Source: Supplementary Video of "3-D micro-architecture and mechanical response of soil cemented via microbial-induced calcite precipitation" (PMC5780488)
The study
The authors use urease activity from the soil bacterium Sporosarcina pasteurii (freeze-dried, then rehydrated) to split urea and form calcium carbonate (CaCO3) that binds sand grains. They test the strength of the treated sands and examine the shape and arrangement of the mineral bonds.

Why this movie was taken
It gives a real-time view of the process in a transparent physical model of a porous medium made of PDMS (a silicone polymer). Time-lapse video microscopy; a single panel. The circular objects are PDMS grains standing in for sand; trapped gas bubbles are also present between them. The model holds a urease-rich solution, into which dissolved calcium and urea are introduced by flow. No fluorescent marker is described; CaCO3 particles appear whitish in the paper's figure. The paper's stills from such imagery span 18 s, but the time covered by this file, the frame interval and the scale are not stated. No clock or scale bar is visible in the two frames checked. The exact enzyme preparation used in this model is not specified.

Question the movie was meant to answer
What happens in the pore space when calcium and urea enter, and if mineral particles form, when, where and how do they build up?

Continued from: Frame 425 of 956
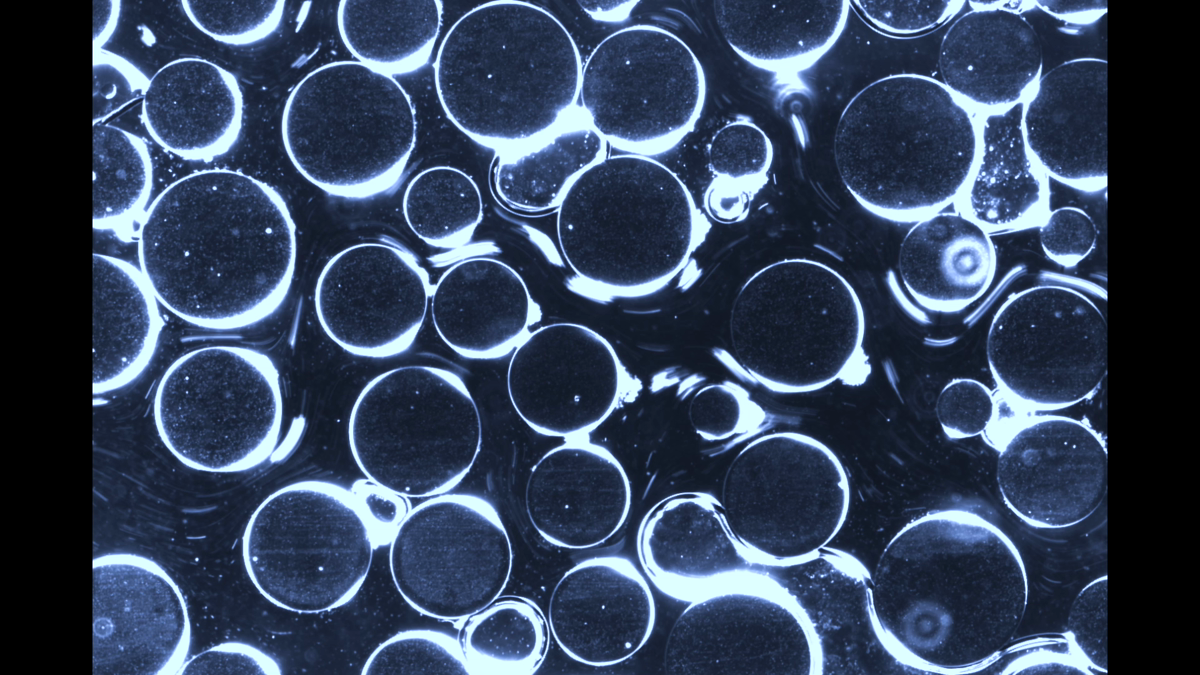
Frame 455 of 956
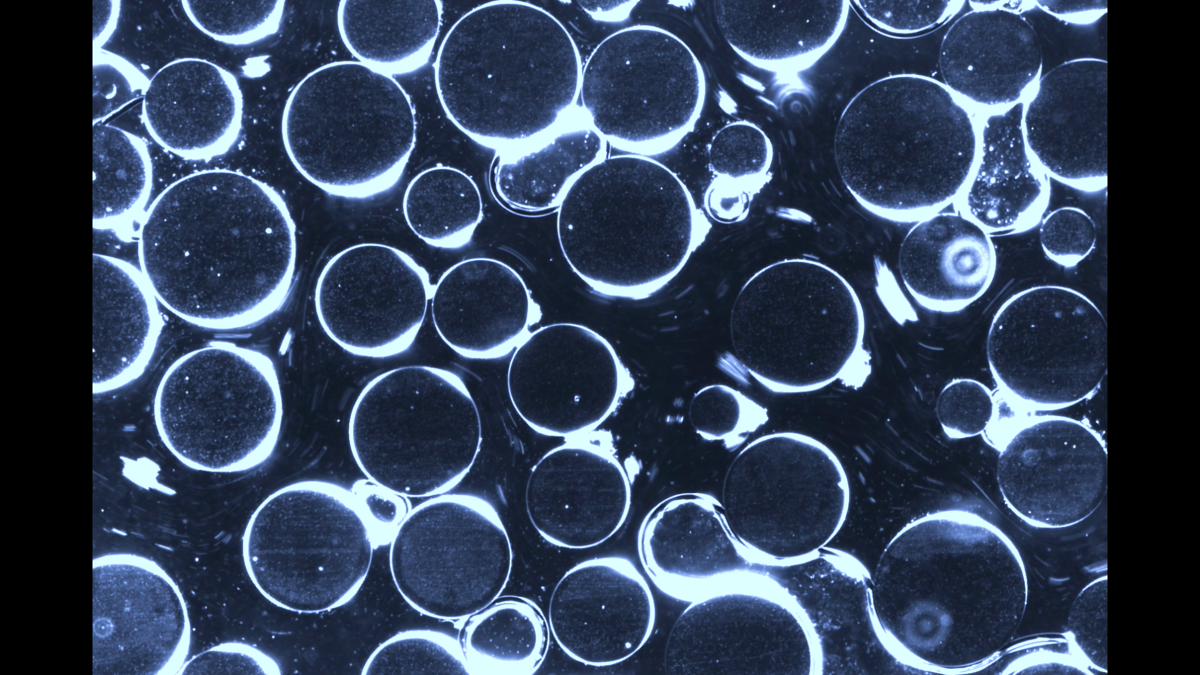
Flow slows, and suspended material now shows as fewer, bulkier aggregates, while the bridge at one grain contact catches more of it. Typical long streaks shrink by nearly a third while the stationary grains keep their brightness, so liquid moves less far per exposure. Beside the upper-right grain and in the lower-left channel, ragged masses are smeared into short parallel strokes, as expected if many particles move together as one floc. Flocs like this, probably CaCO3, could form when particles collide and stick, or break off upstream deposits. Clogging or a change in inflow could cause the slowing.

The bridge above the grain left of the lower-central bubble gains a lumpy, gapped extension, with a loose fragment just beyond it. The granular fringe on the grain above has shrunk, so shed pieces may have lodged there, though the single jump hides their path. The small central grain's cap has thickened on its lee side, again favouring piecemeal capture. Bonding remains untested.

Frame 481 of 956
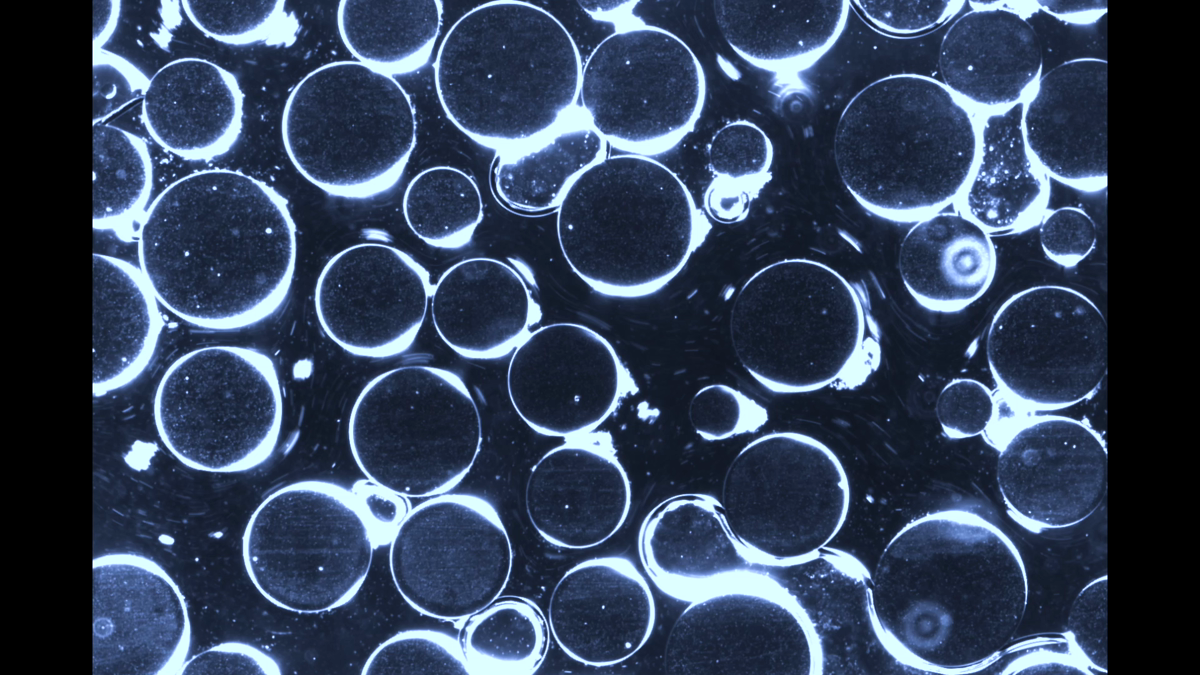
The deposit on the large central-right grain now grows by catching flocs, while other sites lose loose pieces. Its lee-side cap has gained a lumpy extension up the flank that encloses a small gap, plus a granular fringe below. Smeared fragments lie along the grain surface just above it, as if following the curved flow into the sheltered zone. That porous form fits aggregates, probably CaCO3, packing onto earlier ones better than smooth crystal growth, though urease-supplied carbonate could be knitting them together.

The bridge above the grain left of the lower-central bubble persists, but the fragment beyond it has gone, and the small central grain's cap has lost its lower lobe.

Compact flocs with sharp outlines now sit in open pores, one beside the ragged cap and others in the left channel, so a sharp outline alone does not show attachment. Streaks shorten again in pores across the network, so flow is probably slowing as a whole rather than only locally, but it has not stopped.

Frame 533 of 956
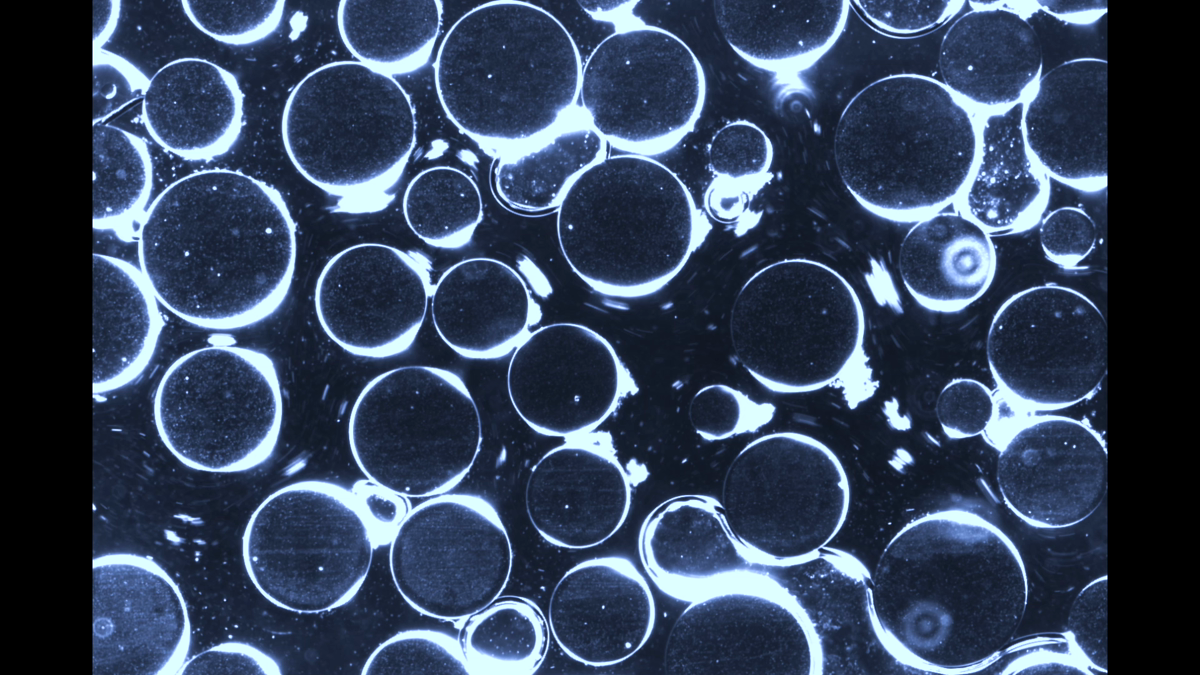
Bulky flocs spread through more pores and reshape the deposits they join, and the wake deposit on the large central-right grain proves to be loose. The extension up its flank is gone, and a ragged mass now hangs below the cap, pointing into the pore. Either shear dragged the old material downstream or it was shed and replaced; the single jump can't tell which. Either way, any CaCO3 knitting I suggested there had not fixed the outer layer.

The flocs are no broader than those of the previous images, but they now occur at many places: smeared in the throat toward the right-hand grains, less so in the wider pore below, and drawn out along the underside of an upper-left grain as if sliding past it. This could reflect continued aggregation, probably of CaCO3 supplied by ongoing urease activity, or a batch shed upstream. A clump again sits on the upper right of the grain left of the lower-central bubble, while the nearby free floc has gone, so that floc may have lodged there. The bridge above persists, and the small central grain's cap has lengthened, so inner material is retained better than outer fringes.

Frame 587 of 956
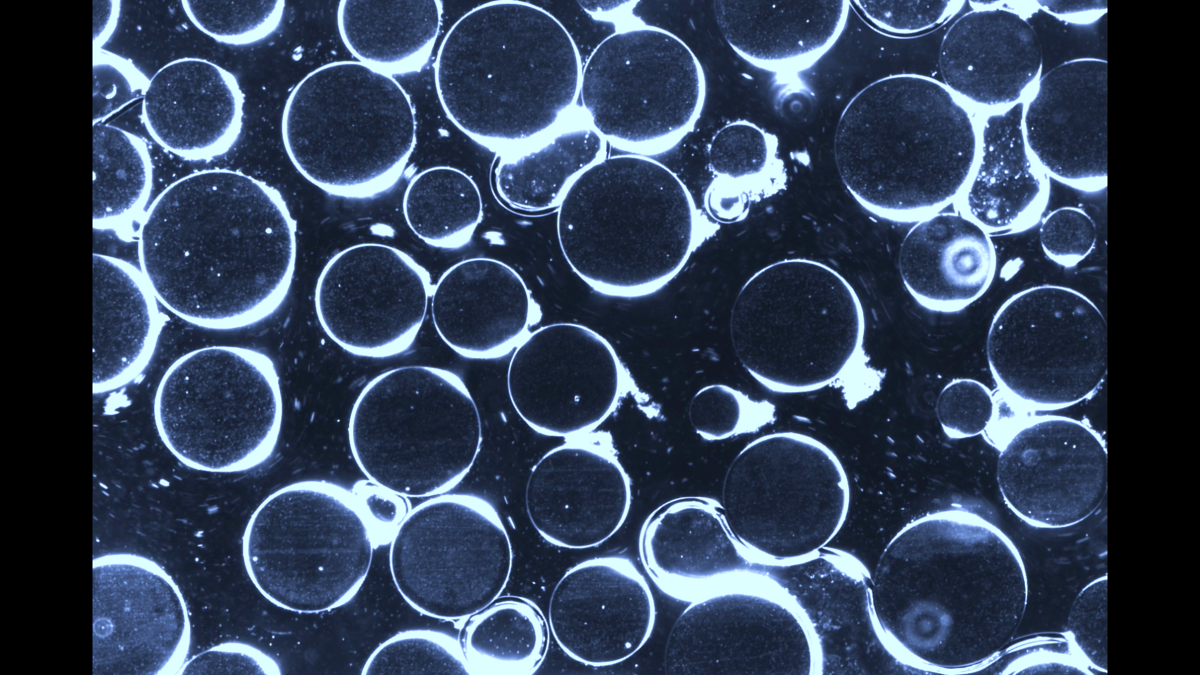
Flocs now collect on lee sides of several grains while open pores carry fewer bulky ones and flow continues to slow, so capture outpaces release at some sites. The largest gain is beside the small bubble, where earlier masses only slid past: a sharp-edged granular mass now wraps the right flank of the small grain and reaches the bubble. The grain and bubble together probably shelter a pocket of slow fluid, and the weaker flow would make holding loose material easier. The large central-right deposit also spreads sideways with a ragged edge, and the cap above the bridge trails a gapped chain of lumps into the pore, either particles caught on one another or a fringe being pulled loose.

This porous growth again favours packing of flocs, probably CaCO3, over crystals enlarging in place. Adhesion is still selective: the clump on the grain below the bridge is gone, so the lodging I suggested for it was brief at best, and the mass sliding beneath the upper-left grain has moved on. The bridge and the small central grain's cap persist almost unchanged.

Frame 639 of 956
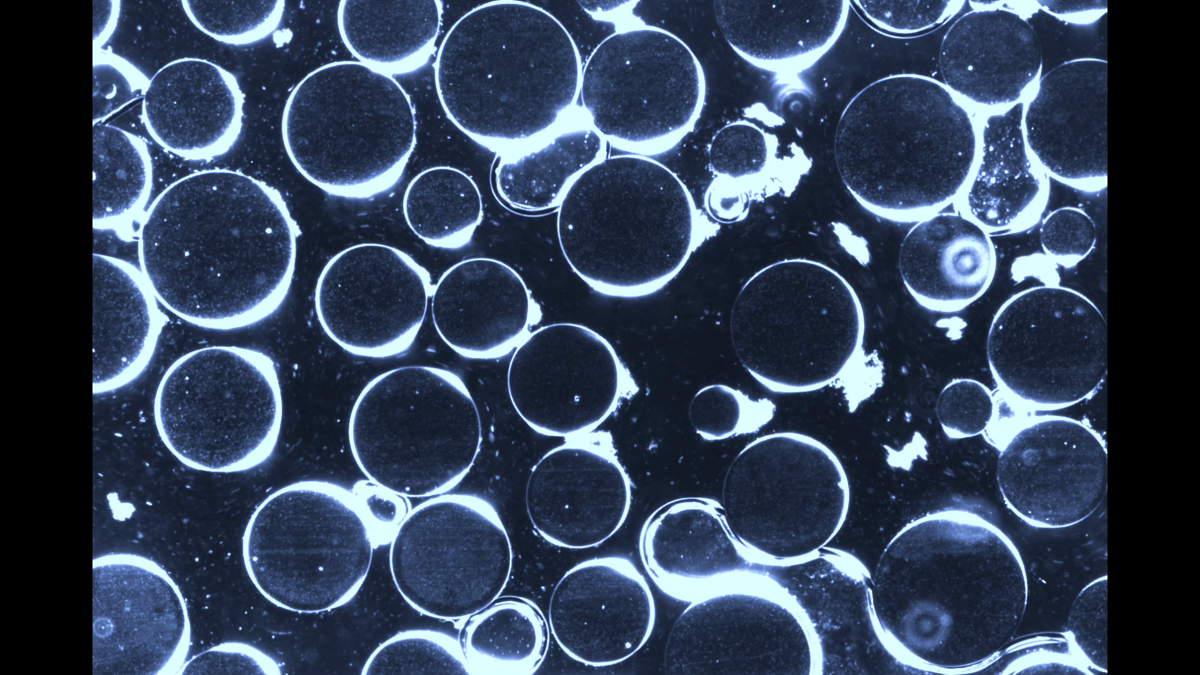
Bulky flocs return to the open pores as flow weakens further, while the bridge and inner caps change little. Broad, ragged masses, probably CaCO3, sit in the right-hand pores, and one nearly fills the gap between a small grain and the larger grain below it. If it lodges, it could throttle that throat. They are about as broad as the larger earlier flocs, but their outlines are crisper. Streaks nearby have shrunk to short dashes although the stationary grains keep their brightness, so the liquid is moving more slowly, which would also let particles stay in contact and stick. Clogging or weaker inflow could cause the slowing.

The mass beside the small bubble gains a lumpy arm into the pore and is now the most enlarged deposit, and a separate floc lies just above its grain, either approaching or shed. The large central-right deposit regains a gapped rim up its flank, where an earlier one was lost, so that sheltered spot recaptures material repeatedly. The chain trailing from the cap above the bridge is gone, showing it was weakly held. The bridge and small central grain's cap barely change, but slower flow tests their attachment less.

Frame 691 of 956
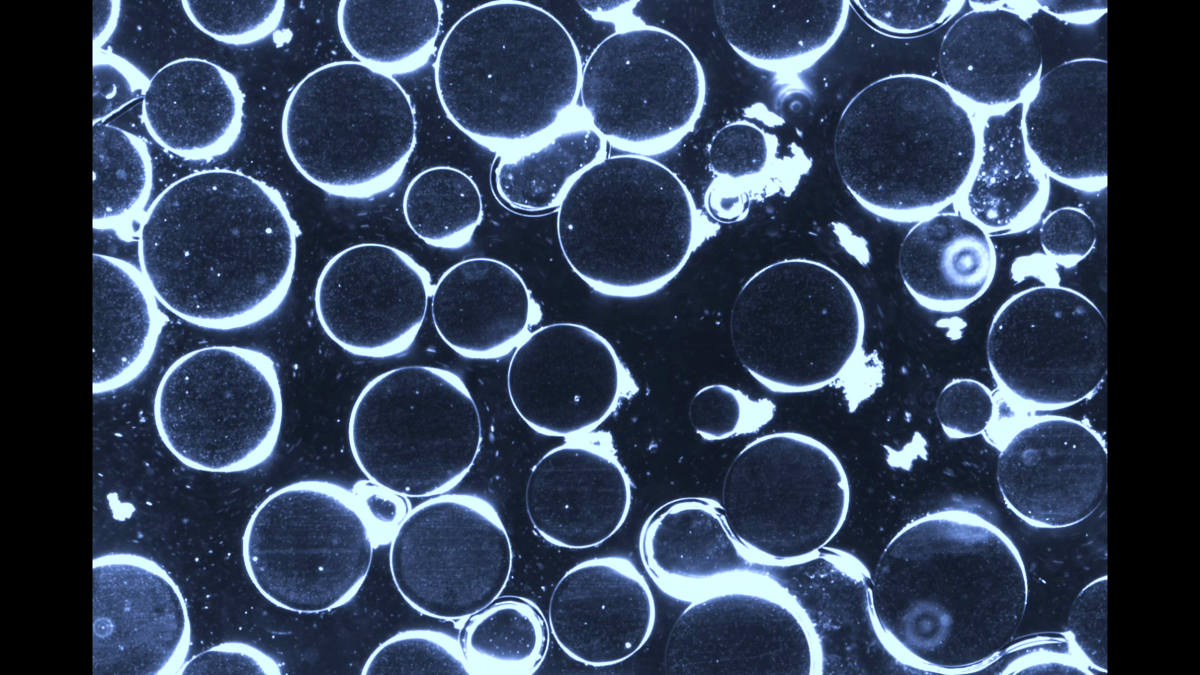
The system's progress is hidden again: the recording holds one image, and even the loose flocs in open pores and the fine specks keep their exact places from frame 639 to frame 691. The floc in the gap between the small right-hand grain and the larger grain below therefore can't be called lodged, and the unchanged bridge and caps say nothing about bonding. Urease may have kept supplying carbonate unseen.

The held view does suggest how the solids are distributed. Left-hand pores contain mostly dispersed fine specks and one compact floc, whereas most bulky free flocs lie in the right-hand pores. If flow runs rightward, as the lee-side caps suggest, small particles, probably CaCO3, may collide and stick as they travel, so that flocs gather fine material downstream. Flocs shed from central deposits could give the same pattern. The slowing of the flow itself looks real: a shorter exposure would also shorten streaks, but it would dim the stationary grains, and they have kept almost the same brightness since the start.

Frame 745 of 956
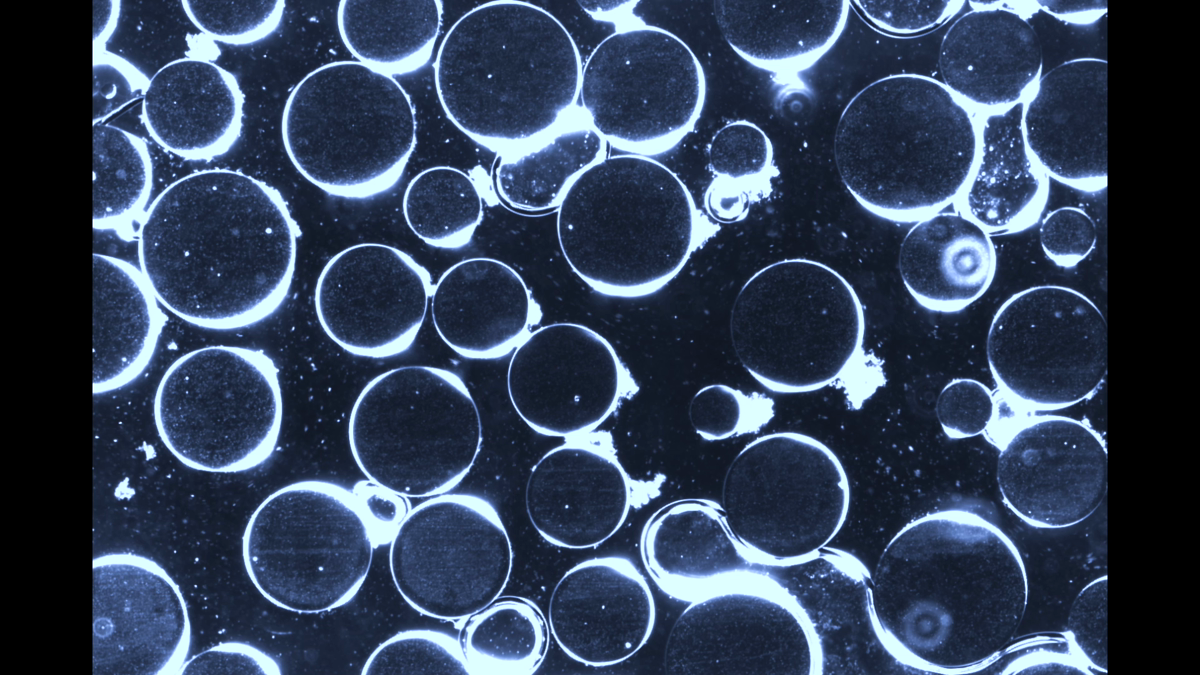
Flow now clears the bulky flocs from the right-hand pores and strips weakly held material, while compact inner deposits remain. The floc in the gap above the large right-hand grain is gone, so it never throttled that throat. Mostly fine specks are left there, which weakens my suggestion that flocs steadily coarsen downstream; bulky flocs more likely pass in batches.

The mass beside the small bubble first loses its arm and then more of its flank, so even a sheltered pocket doesn't secure the outer layers. A floc briefly spans from the small central grain's cap toward the larger grain above, but by frame 745 it has gone and the cap beneath remains. A clump also lodges between a small upper-left-central grain and the neighbouring gas bubble, and it persists. Later, new clumps appear at an upper-left grain gap and beside the grain below the bridge.

Narrow gaps probably trap flocs, presumably CaCO3, but capture there is not yet bonding. The bridge and the large central-right cap change little.

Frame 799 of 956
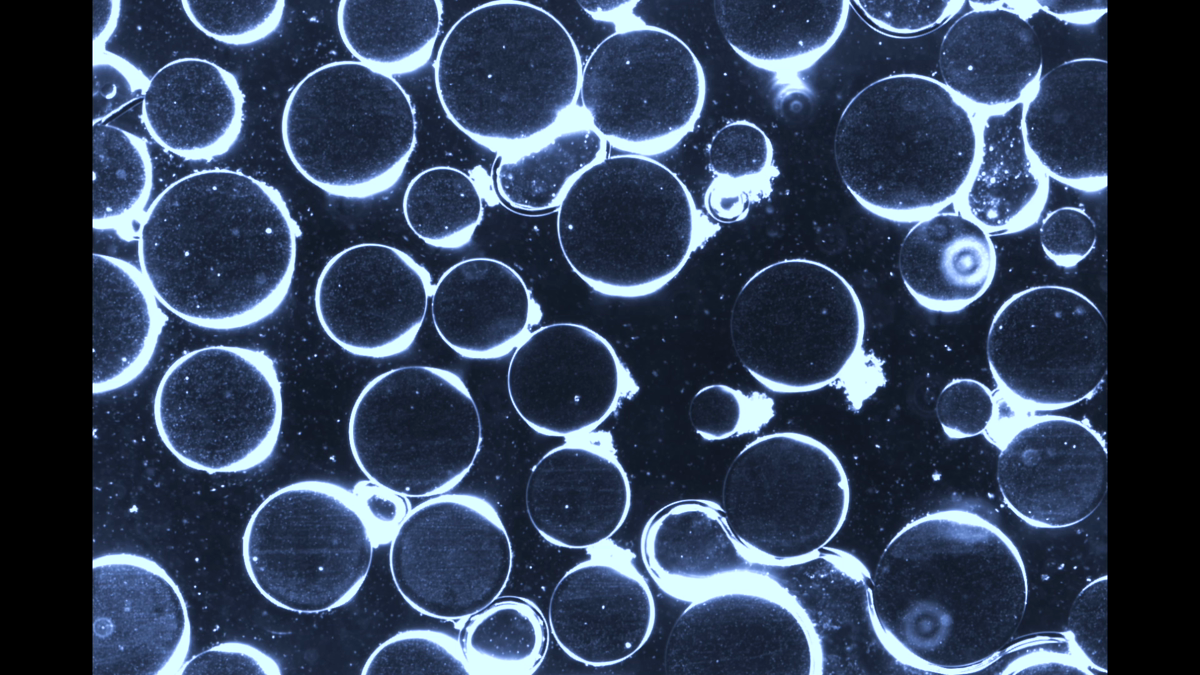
Flow strips recent captures from two sites while a floc lodges in another narrow gap, so the outer deposits keep turning over around a stable inner core. The clump on the right flank of the grain below the bridge is gone, and a lumpy mass now fills the gap between that grain and the next one below. The shed clump may have slipped into the gap, or another floc may have arrived; the image holds still through frame 790, so the single jump hides the path.

The clump in the upper-left grain gap has also gone, so narrow gaps trap flocs less reliably than I suggested. Free flocs have left the left-hand channel, leaving mainly fine specks.

The bridge, the caps on the small central and large central-right grains, and the clump beside the upper-left-central bubble barely change as the specks rearrange. Their persistence is consistent with CaCO3 binding the inner particles, but shelter or wedging could also hold them.

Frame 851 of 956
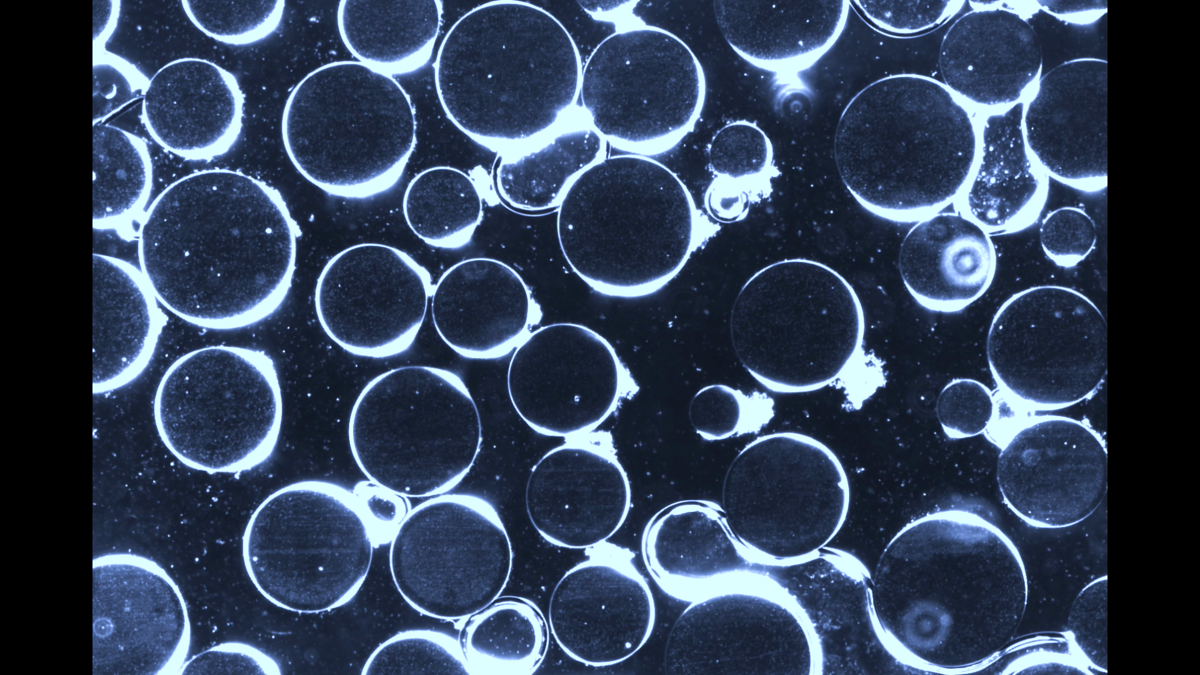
Retention holds at every site this time: only the suspended particles move on, while even recently caught flocs stay put. The compact floc in the wide right-hand pore and the small one in the left-hand channel are gone, and the fine specks are rearranged throughout, so liquid or particles moved between the two images. Yet the mass wedged below the grain under the bridge keeps its shape, as do the ragged fringe on the large central-right grain and the clump beside the small bubble. The steady turnover of outer layers I described last time has therefore paused, at least across this one image change.

CaCO3 growing between particles as urease supplies carbonate could be stiffening these fringes. Weaker shear is the simpler explanation: most specks now appear as points rather than streaks while the stationary grains keep their brightness, so particles barely travel during an exposure. With few bulky flocs in transit, there is also less to collide with or add to the deposits. Fewer flocs could mean less upstream shedding, falling reagent supply or simply slower delivery, so this stability doesn't establish bonding.

